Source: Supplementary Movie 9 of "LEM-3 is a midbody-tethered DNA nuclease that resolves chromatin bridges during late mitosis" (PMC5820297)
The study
The authors film early C. elegans embryos and use mutants, RNAi and DNA-damaging treatments to ask where the DNA nuclease LEM-3 (orthologue of human Ankle1) is found during cell division and what it does for chromosome segregation.

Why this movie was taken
LEM-3 has two serines, S192 and S194, in a consensus sequence for the AIR-2/Aurora B kinase. Genome editing changed both to alanine in GFP-tagged LEM-3. This mutant embryo was also treated with capg-1 RNAi, which depletes a condensin I subunit and so perturbs chromosome structure. Left panel: GFP::LEM-3 (here the S192A S194A form); right panel: mCherry::H2B, a histone marker for chromatin. Both are greyscale, intensity scaled 0 to 20000. Spinning-disk confocal; the methods give one image every 10 s, but no clock or scale bar is printed. The labels do not name the mutation or RNAi; these come from the movie list and file order.

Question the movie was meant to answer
When and where, if at all, does the mutant LEM-3 signal appear during division, and how do the chromosomes behave?

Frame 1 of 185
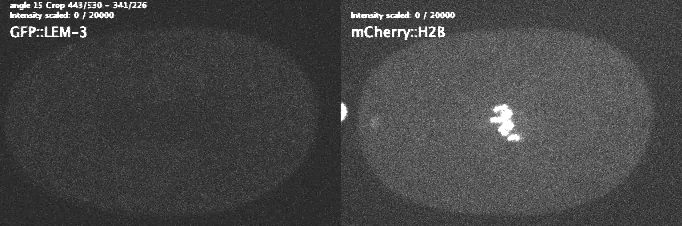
The embryo is a single undivided zygote in prometaphase of its first mitosis. Its mCherry::H2B-marked chromosomes are condensed in one cluster near the cell centre, with arms and one clump still jutting out, so a tidy metaphase plate has not formed. Condensin I depletion may contribute to this ragged shape, but chromosomes still congressing would look similar.

Normally, spindle microtubules align the replicated chromosomes, cohesin cleavage frees the sister chromatids, and the spindle pulls them apart before a furrow cuts between them. Condensin I helps compact and resolve the sisters. In other work, its loss leaves DNA bridging the separating masses, in the path of cytokinesis. AIR-2/Aurora B acts on chromosomes until metaphase, then moves to the spindle midzone and midbody, where it could phosphorylate a nuclease able to process such bridges. Human Ankle1 has also been reported at the midbody. The experiment asks whether LEM-3 can still reach its site without S192 and S194.

For now, the mutant GFP::LEM-3 is only a faint, even haze in the cytoplasm, with no enrichment on the chromosomes. The bright H2B spot just outside the embryo is probably a polar body, or a neighbour's chromatin, and would mark the anterior only if the former.

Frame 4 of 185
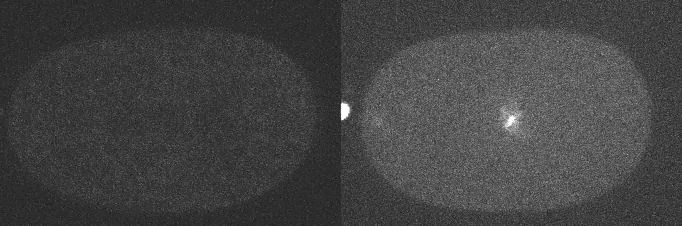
The zygote is still in its first mitosis, and there is no sign yet that the sister chromatids have separated. The mCherry::H2B mass shrinks within a few images to a small bright core with a blurred halo, but no second mass moves away from it and no furrow cuts in. Chromosomes cannot lose that much chromatin in about 30 s or less, and decondensation would come only after segregation. Most of the chromatin has therefore probably left the focal plane, as the embryo outline also shifts slightly; a tilting spindle or further congression could contribute. The remaining core cannot be read as a compact metaphase plate, or as a defect caused by condensin I loss.

A faint H2B spot just inside the pole beside the bright outer body comes and goes with focus. It could be the second polar body, which would modestly favour that end being anterior.

Mutant GFP::LEM-3 stays diffuse in the cytoplasm, with no focus on chromatin. This says little about its recruitment, because no midzone or midbody is evident yet.

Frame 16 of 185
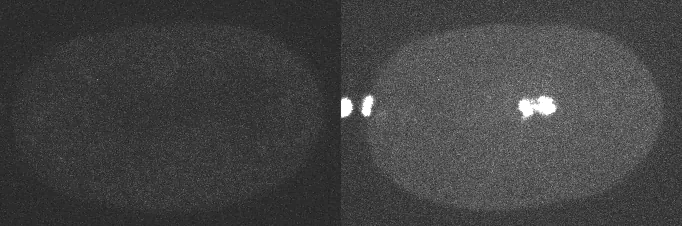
The zygote aligns its chromosomes and enters anaphase, but the sister chromatids do not come apart cleanly. Within 20-60 s of the last note, H2B-marked chromatin forms a plate across the embryo's long axis; it broadens, and two masses along that axis can first be told apart about 90 s after the last note. Cohesin has presumably been cleaved, yet a chromatin strand still joins the lumpy, rounded masses instead of leaving the clear gap between parallel bars that the same LEM-3 mutant shows without capg-1 RNAi. Incomplete compaction and resolution after condensin I depletion probably explains this, although the masses are still close and the signal saturated. The chromatin nearly disappears for one image just after the two masses become distinct and then returns in full, which supports a focus effect, as inferred earlier.

The dividing chromatin now lies farther from the probable polar bodies, consistent with cortical pulling on the spindle toward the posterior.

Mutant GFP::LEM-3 remains diffuse, with no focus on the bridge. No furrow is present, so midbody recruitment is still untested.

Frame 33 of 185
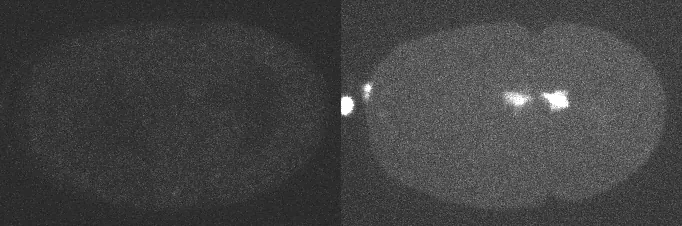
The zygote has begun cytokinesis while its sister chromatin is still poorly separated. About 20-30 s after the last note the cortex indents between the two H2B masses; one side reaches its depth almost at once and the other within about another 30 s, and over the next two minutes the visible notches hardly deepen. Midzone and astral microtubule signals presumably activate RhoA and actomyosin there. The furrow sits nearer the end away from the probable polar bodies, as expected for a larger anterior AB and a smaller posterior P1.

The masses roughly double their spacing but keep points of chromatin directed at each other, as if trailing arms were under tension while the spindle pulls. This strengthens the case for a bridge after condensin I depletion. The strand is no longer clearly continuous, but whether it resolved, thinned below detection or left focus is unclear: the whole chromatin signal dims and recovers with focus.

Mutant GFP::LEM-3 shows no clear focus at the furrow or between the masses. No midbody has formed yet, so the key test is still ahead.

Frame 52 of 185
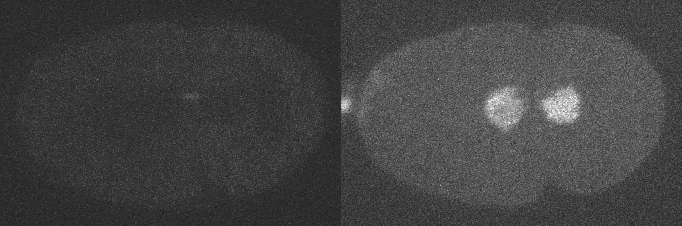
The mutant GFP::LEM-3 now forms a weak focus between the sister chromatin masses. A barely detectable patch appears about 30 s after the last note, stays through the interval, strengthens over the last minute and is a short streak along the spindle axis by about three minutes. It falls in the H2B gap, so bleed-through is unlikely. It could mark the compacting midzone, a nascent midbody or thin bridge DNA. Losing S192 and S194 therefore does not fully block recruitment, but this focus alone cannot show whether recruitment is reduced.

The zygote is also leaving mitosis: both masses swell and dim as chromatin decondenses, presumably inside re-forming nuclear envelopes. The anterior one rounds first, while the posterior keeps a point toward its sister until the end, consistent with a persisting tether. They stay close together, although no continuous H2B bridge is visible.

The furrow is now deeper than its outline suggests: the notch on one side deepens by more than half, and a thin dark cleft in the cytoplasmic GFP runs from it toward the LEM-3 focus, as closely pressed ingressing membranes would look. Completion around the bridge is unproven.

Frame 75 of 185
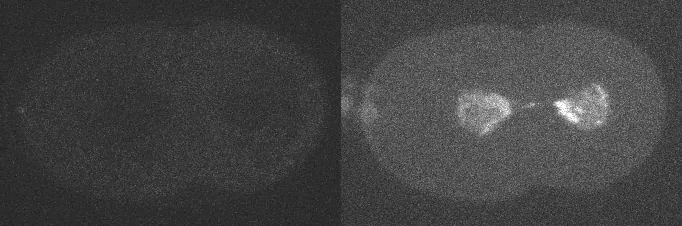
The daughter nuclei are still tied together by DNA as the embryo enters interphase. For the first two minutes they stay close and swell. They then move apart at increasing speed, and their spacing rises by more than half, while both are drawn into teardrops with H2B concentrated on the sides facing each other. A thin H2B thread emerges in the gap and is clearest at the end. The bridge therefore probably never resolved and had only been too thin or out of focus to see. Centrosome-linked dynein pulling on the nuclei, against chromatin left entangled by condensin I depletion, would explain this stretching.

Mutant GFP::LEM-3 compacts from a streak into a dot, is brightest roughly 90 s into the interval, and fades only in the last 30-40 s, after the thread has begun to emerge. A dot that compacts and then goes while the DNA thread stays fits midzone material condensing into a midbody better than stable binding along bridge DNA. Diffuse GFP stays level, so bleaching is unlikely; focus could contribute to the fading.

The furrow notches become shallower, but the dark cleft between notch and focus persists until shortly before the focus fades. Daughters pressing together therefore explains the flattening better than furrow regression.

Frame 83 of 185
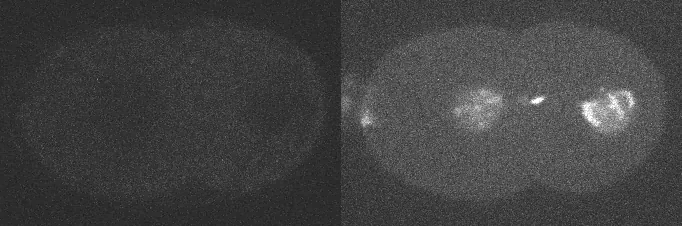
The DNA bridge is being stretched further, and a dense piece of it now lies between the daughter nuclei. Over about 80 s the posterior nucleus does nearly all the moving, shifting away while its point toward its sister blunts. The visible H2B thread tapers from the anterior nucleus and thickens; within about 20 s its outer part becomes a bright body near the division plane while the anterior nucleus rounds and dims. Faint chromatin still trails from this body toward the anterior nucleus, so it is most simply the tip of an unresolved arm coming into focus as the nucleus leaves it. A bridge that snapped and recoiled would look similar, and no H2B is visible between the body and the posterior nucleus.

Mutant GFP::LEM-3 shows no focus on this chromatin, so nothing here shows LEM-3 cutting the bridge; if part of it is breaking, mechanical rupture is an alternative.

Coarse H2B patches in the posterior nucleus could be uneven decondensation or early recondensation. The furrow notches remain, which agrees with the daughters staying separate, though no membrane is marked.

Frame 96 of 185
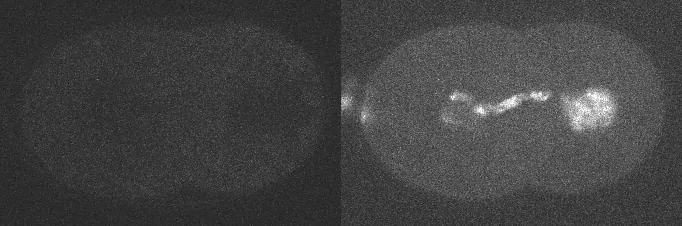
The anterior nucleus, presumably AB, appears to be recondensing its chromatin for the next mitosis while DNA still stretches toward its sister. Within about 20 s the body near the division plane is seen as the tip of a broad H2B arm running back to the anterior nucleus, so this DNA was still attached on the AB side. Over the next minute or so the arm brightens and the nucleus resolves into dense pieces around a dim interior, as in prophase. The posterior nucleus, presumably P1, stays round and finely granular, consistent with the normal lag of P1 behind AB.

The arm tip reaches slightly past the furrow notches, so chromatin probably still occupies the division plane. Near the end the posterior nucleus shifts back and a faint point faces the tip, suggesting a persistent tether, though centrosome-driven nuclear movement could contribute.

Mutant GFP::LEM-3 remains undetectable on this arm, despite its now abundant chromatin.

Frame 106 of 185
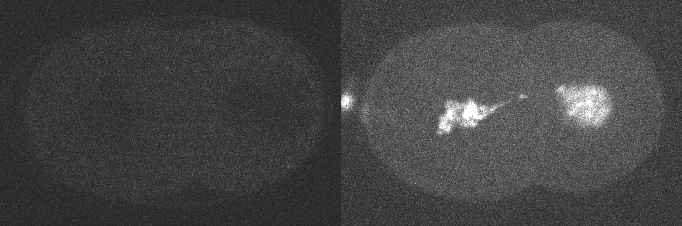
AB has probably entered prometaphase: over about 100 s its chromatin loses the ring around a dim interior and gathers into one dense, irregular cluster, as expected once the nuclear envelope breaks down and spindle microtubules reach the chromosomes. The broad H2B arm is drawn in too. Within about 20 s most of it has pulled back, breaking up into lumps, and it ends as a taper with a thin thread tipped by a small dot. Continued compaction, probably through condensin II, and spindle forces could both contribute.

The dot first lags near the division plane, then shifts slightly toward AB, while P1's nucleus develops a brighter nub facing it. That suggests tension along a strand too thin to see, but the gap between them is empty of visible H2B, so breakage remains possible. P1 is still round and granular, which supports its lag behind AB.

Mutant GFP::LEM-3 shows no focus on the thread, the dot or AB's condensed chromosomes.

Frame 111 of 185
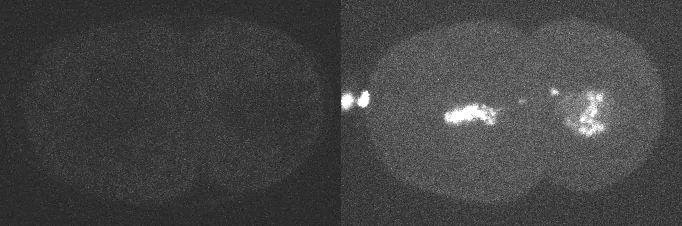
P1 has now followed AB into mitosis, probably reaching late prophase or early prometaphase. Within about 50 s its finely granular H2B resolves into dense lumps, and the rounded nuclear outline gives way to an irregular, open cluster. AB's chromosomes meanwhile draw into a short bar along the embryo's long axis. That is the orientation expected of an AB metaphase plate, because the AB spindle normally lies transversely, but alignment is not yet proven.

Segregation of the first-division DNA remains unfinished. As P1's chromatin gathers, the nub facing AB stays behind and becomes a bright, separate body, while the fainter dot persists between the cells and AB's thread shortens and fades. The fragments lie roughly in line, so a strand too thin to detect may still hold them, although breakage would also fit. A focus change, suggested by the brightening second polar body candidate, may exaggerate the nub's isolation.

Mutant GFP::LEM-3 shows no reproducible focus on either remnant or on the condensing chromosomes.

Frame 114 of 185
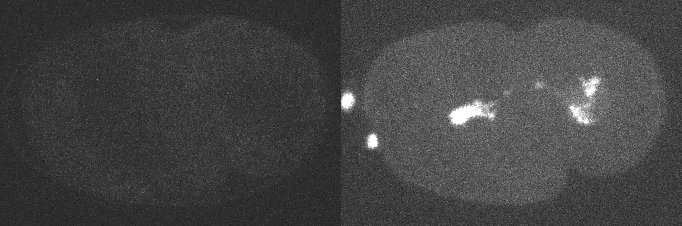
The chromatin remnants left from the first division are being carried toward AB, so the old DNA tether may still be pulling on them. Over about 30 s the small dot and the dimmer nub shift together, keeping their spacing. The nub leaves P1's side and now lies near the line between the furrow notches. A shared invisible strand would explain this, but the cells are also turning: the notches slide in opposite directions, AB's bar tilts and the inner polar body slides along the cortex. Cytoplasm moving with that rotation could carry both fragments. Because the outer body stays fixed, the inner one is probably the second polar body, riding on AB, supporting the anterior assignment.

P1's chromosomes condense further, gathering into two clumps joined by faint H2B. They are separated mainly transversely, so this is probably uneven congression, or chromatin out of focus, rather than anaphase. AB shows no sister separation.

Mutant GFP::LEM-3 remains diffuse, without enrichment on the remnants.

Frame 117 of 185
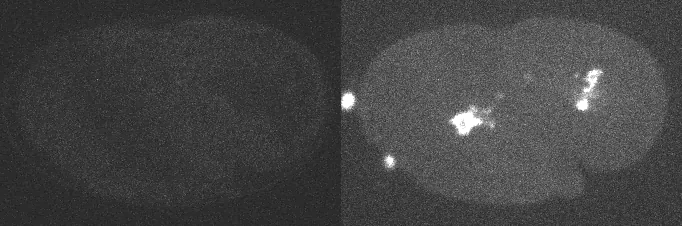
P1's chromosomes are now congressing. Within 10 s the two clumps join into one narrow, lumpy H2B bar, so their separation was indeed not anaphase. The bar lies roughly across the embryo's long axis, as expected for a P1 plate with a longitudinal spindle. A bright knot remains at one end and a faint speck lies beside it, so alignment is incomplete. Incomplete compaction after condensin I depletion may contribute, but out-of-plane chromosomes would look similar.

AB's bar shortens into a compact, pointed cluster that still trails faint chromatin toward P1. The plate may be tilting in the focal plane, or anaphase may be starting; no sister masses have separated.

The two remnants keep their spacing but dim. Their paths match the rotation of the notches and inner polar body, so my tether explanation for their shared drift is weakened; whole-embryo turning could carry them.

Mutant GFP::LEM-3 remains diffuse.

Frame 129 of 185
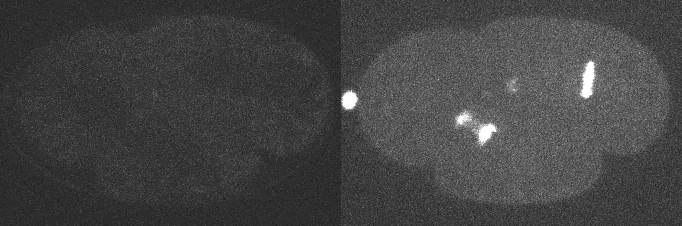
AB has entered anaphase, and its sisters are again separating poorly. Within about 40 s its irregular cluster becomes two ragged H2B masses; they then spread only slowly, with faint chromatin still between them. A condensin I-dependent bridge is likely. Their unequal size could reflect focus or uneven segregation. A new notch deepens in AB's cortex roughly opposite their midpoint, so AB's own furrow is probably starting.

P1 finishes congression: its lumpy bar becomes a straight metaphase plate. Midway, an arm of its chromatin points along a broken line of H2B toward the first-division remnants, then is drawn in. That revives the tether explanation I had weakened, and suggests the plate captured the arm or pulled it free.

Mutant GFP::LEM-3 returns as a distinct dot near these remnants, slightly offset from the H2B. It lasts at least 90 s, is nearly as bright as the first-division focus at its peak, and drifts along with the remnants. Old midbody material coming back into focus fits best, though stretched DNA is possible. No clear focus appears between AB's sisters.

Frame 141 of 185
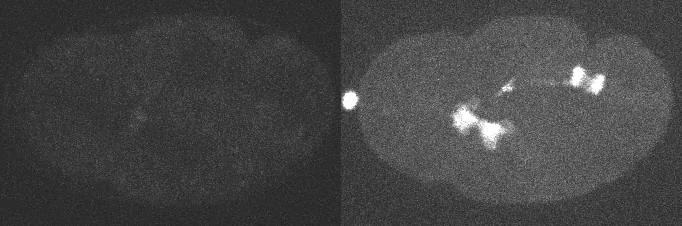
P1 has followed AB into anaphase, and its separation exposes the first-division tether. Its H2B plate thickens within about 20-40 s, becomes V-shaped as one end opens first, then yields two masses still joined by faint chromatin. A new notch deepens beside them, so P1's furrow is probably starting.

From P1's AB-facing mass, a thin thread emerges and runs toward the old remnant, which stretches into a spindle shape with a tail toward AB. P1's plate therefore had not fully freed itself: DNA left entangled in the first division is probably being pulled taut again, though focus may help reveal it.

AB's sisters swell and blur, suggesting decondensation, yet stay close and bridged. Mutant GFP::LEM-3 now forms a clear band between them, across the spindle axis, within about a minute of the last note. The brighter H2B masses lack it, so bleed-through is unlikely; midzone recruitment fits best, repeating the first division. AB's notch becomes shallower, but a thin GFP line also extends from the band away from the notch, probably part of the new cell boundary, so this need not mean furrow failure. P1 shows no LEM-3 signal yet.

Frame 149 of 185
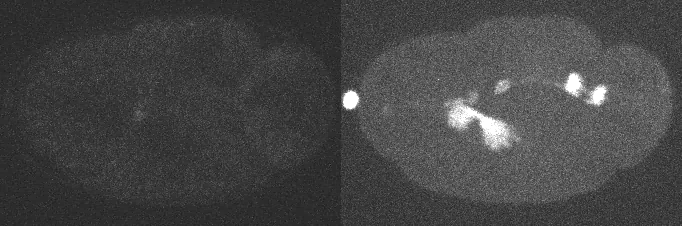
AB is leaving mitosis with its sisters still joined: over about 80 s both H2B masses swell and soften, while the chromatin between them stays a thick, tapered bridge. AB's cortical notch flattens almost completely, yet a faint GFP line now runs from the bridge midpoint to where the notch was and another leads away on the opposite side. Daughters pressed together around the bridge explain this better than furrow regression, although the line is near the detection limit and closure at the bridge itself cannot be seen.

Mutant GFP::LEM-3's band between these sisters brightens and narrows toward a spot at the bridge's midpoint, with a weak streak to one side. That fits a midzone compacting into a midbody, though binding to bridge DNA is possible too. Recruitment without S192 and S194 has now been seen in two divisions, and here it is at least as bright as in the first.

P1's sisters slowly move apart, with faint chromatin trailing between them. Indentations now flank P1, and a boundary in the GFP signal passes between its sisters, suggesting an advancing furrow. A LEM-3 focus there is at most starting.

The thread to the old remnant persists but bows, and the remnant rounds up, which weakens my view that it was being pulled taut.

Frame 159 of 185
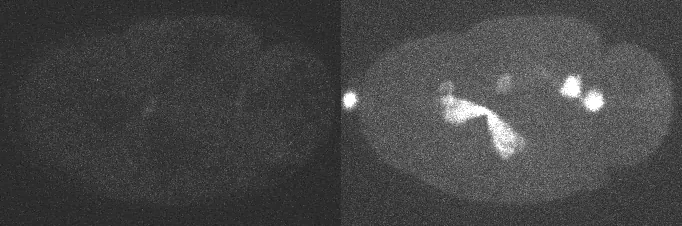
AB's sister chromatin masses are being drawn apart, but one continuous bridge still holds them. Over about 100 s both lengthen into teardrops pointing at each other, and the thick bridge narrows to a bent waist. This repeats the first division: outward pull on re-forming nuclei, against DNA unresolved after condensin I depletion, fits best. The bend suggests that something holds the midpoint, perhaps midbody or membrane. AB's notch has not returned and the line from the waist is now too faint to follow, so the furrow's state there stays open. The brief fading of the bridge is probably focus, since it returns in full.

Mutant GFP::LEM-3 stays at the waist throughout. It dims midway at the same moment as the bridge, so that dip is also focus, and it then stretches into a streak leading from the waist toward the first-division remnant. A second LEM-3 focus now builds in the gap between P1's sisters, at the end of a thin GFP line running to P1's notch. That fits a midbody at the edge of a nearly closed furrow, so recruitment has occurred in all three divisions.

P1's sisters round up with a cleaner gap. The thread to the old remnant arches further, so it looks slack, while the smaller dot travels alongside AB's anterior sister.

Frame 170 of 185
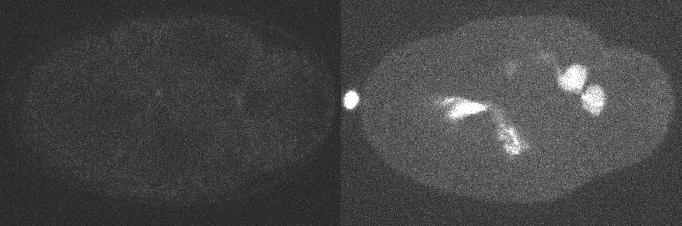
P1 is now exiting mitosis behind AB: its two H2B masses grow into larger, softer, rounder nuclei, as expected when chromatin decondenses inside new envelopes. They remain almost touching, so complete separation is unproven. The first-division thread still arches from P1's anterior nucleus toward the old remnant, so that DNA has survived a second mitosis unresolved.

AB's bridge also persists. Its posterior half and nucleus dim sharply within about 20 s, but the outer polar body brightens at the same moment, so this is mostly a focus shift rather than breakage; a faint strand still links the sisters at the end. The posterior nucleus now looks coarse and patchy, probably from uneven decondensation.

Mutant GFP::LEM-3's streak near AB's waist compacts to a dot that ends beside the bridge rather than on it, favouring midbody over bridge DNA. The focus between P1's sisters persists and brightens until it matches AB's dot, so P1 has clearly recruited the mutant protein too. P1's flanking notches become shallower, but thin GFP lines still run from this focus toward both of them; cells pressing together therefore fits better than furrow regression.

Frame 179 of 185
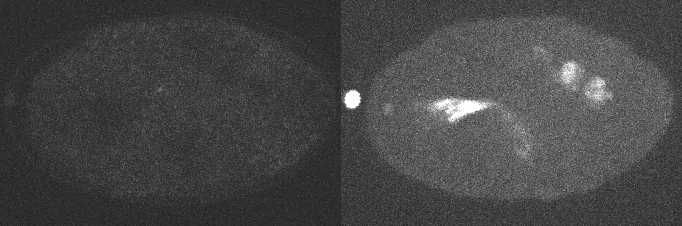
AB's sister nuclei stay tethered as the embryo moves further into interphase, with no sign that the bridge is being resolved. The posterior nucleus and its half of the bridge brighten within 30 s and then fade over the next minute, confirming that the earlier dimming was focus. A faint arching H2B strand still reaches it, and the anterior nucleus remains drawn to a point toward it.

P1's nuclei stay close until the last 20 s, then show a clearer gap. Their centres barely move apart while both shrink and dim, and the inner polar body returns, so this is mostly a change of optical section. The first-division thread fades too, so its apparent detachment is not proof of breakage.

Mutant GFP::LEM-3 persists as a small dot beside AB's bridge, still favouring midbody-like material. P1's focus reaches its peak about 30 s in, as bright as AB's, and dims only when the optical section changes. Thin GFP lines still lead from it toward both former notches, even as P1's outline flattens to a smooth curve. The flattening is therefore probably P1's daughters and their neighbours settling together inside the eggshell rather than a furrow coming undone, though no membrane is marked.

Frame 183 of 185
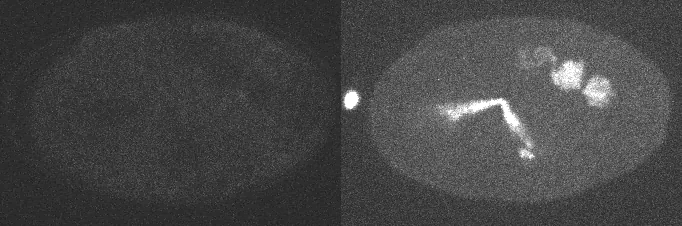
The AB sister nuclei are still joined by one continuous DNA bridge, and much of the posterior sister's visible chromatin appears drawn out into it. Its posterior half nearly vanishes, then returns within about 20 s as a thick H2B shaft ending in a small clump. The inner polar body fades as this happens, so the change is mainly one of focal plane, although early recondensation could add brightness. The sharp kink between two fairly straight arms suggests tension around a held midpoint, perhaps midbody remnant or membrane.

Mutant GFP::LEM-3's dot persists beside the kink for about 20 s, then disappears just as the bridge comes fully into view. It therefore probably lies at another depth, which further favours midbody-like material over bridge DNA.

P1's nuclei again look large and almost touching, confirming that their clearer gap was optical. The arched first-division thread and remnant also return, with no sign that this DNA was resolved.

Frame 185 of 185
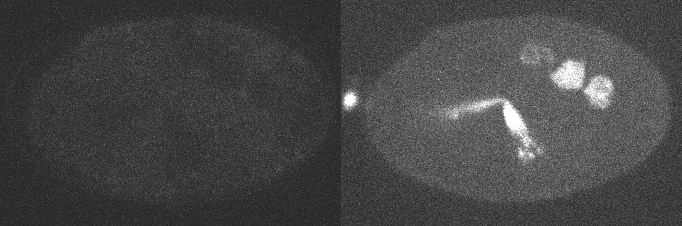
The AB bridge remains unbroken as the movie ends, with DNA from both AB sisters still running through the kink. Over 20 s the posterior H2B shaft becomes thicker and brighter just beyond the kink and frays into small clumps at its far end, while the anterior arm thins and fades. Chromatin sliding across the midpoint is possible, but the outer polar body dims too, so a focal shift probably explains most of this.

The first-division remnant now looks like one or two faint, rounded patches rather than an arched thread. It may be decondensing like a micronucleus, or merely be seen at another depth. P1's nuclei stay almost touching.

Mutant GFP::LEM-3 shows no focus at AB's kink, but its focus between P1's nuclei is still clearly present. Across all three divisions, then, the mutant protein has gathered in midzone- or midbody-like foci that last minutes, without coating the bridges. Losing S192 and S194 does not abolish recruitment; whether it weakens it, or leaves these bridges uncut, needs wild-type LEM-3 filmed in the same way.

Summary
In *C. elegans* embryos, condensin helps compact and resolve sister chromatids, the spindle separates them, and a furrow closes between them. DNA still in the way must be resolved. Here, after capg-1 depletion, chromatin bridged the sisters in the zygote's division and again in AB's. The zygote was in prometaphase at 0 min and anaphase by about 2 min, with H2B joining the masses; furrowing began near 2.8 min. By 12 min the interphase nuclei were stretched into teardrops linked by a thread. The cell cycle continued regardless: AB reached prometaphase near 17.5 min and P1 began visibly condensing within about a minute. AB was in anaphase by about 20 min and P1 by about 22.5 min. AB's sisters remained joined by a thick bridge, still unbroken at the end (about 30.5 min), while a first-division chromatin remnant persisted between AB and P1. Mutant GFP::LEM-3 stayed mostly diffuse, but weak foci lasting minutes formed between the sisters in all three divisions. Apparent losses of chromatin were often focus changes.

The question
Largely answered for where and when. Mutant LEM-3 showed no enrichment on condensed chromosomes (frames 1, 114) and no coating of bridges (frames 75, 185). In the zygote a focus appeared near frame 35, compacted to a dot and faded by about 75; a similar dot returned beside the first-division remnant around frames 120-132. Between AB's sisters a band formed from about 134, narrowed to a spot at the bridge midpoint by 149 and ended as a dot beside the bridge until about 183. P1's focus rose from about 149, matched AB's dot by 170 and was still present at 185. Position and timing fit midzone and then midbody. The chromosomes separated poorly, with clear bridging (75, 149, 185). Recruitment is therefore not abolished. Reviews by the same group report that these substitutions diminish or largely attenuate midbody localization (PMC8160109, PMC11975286). The wild-type YFP::LEM-3 movie does show a brighter, longer-lasting first-division focus, but with a different tag, so this movie alone cannot measure the reduction.

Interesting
First, the mutant protein reaches the midpoint of AB's bridge, yet the bridge stays uncut for more than ten minutes. In a separate membrane-marked embryo filmed for bridge resolution (Supplementary Movie 5), LEM-3 also gathers at the midpoint and the visible bridge is then lost. Phosphorylation may matter for retention or activity as well as arrival. That recruitment occurs is fairly certain; the link to the uncut bridge is a guess. Film wild-type and mutant GFP::LEM-3 after the same capg-1 RNAi, in z-stacks, and time bridge loss.

Second, furrow notches flatten while AB's bridge persists, which could suggest furrow regression and binucleate cells. Faint boundary lines lead from P1's focus and, earlier, AB's, and notches also flatten in the membrane-marked embryo, whose dividing membrane stays intact. Pressed cells are therefore likelier. Confidence is moderate for P1 and low for AB; film a membrane marker.

Third, first-division chromatin left between AB and P1 survives the next mitosis, with a thread reaching P1's chromatin, and ends as rounded, faint patches. It could become a micronucleus and cause chromosome loss. Persistence is fairly certain; micronucleus formation is a guess. Image nuclear envelope and lamin markers, and follow specific chromosomes.

Fourth, AB's late bridge bends sharply at one point, with LEM-3's dot beside rather than on it. A midbody remnant or membrane may hold the DNA under tension. The kink is clear, but its cause is uncertain. Mark midbody and membrane together, then sever one bridge arm by laser: recoil toward its nucleus would show tension, and a stationary kink would support anchoring.

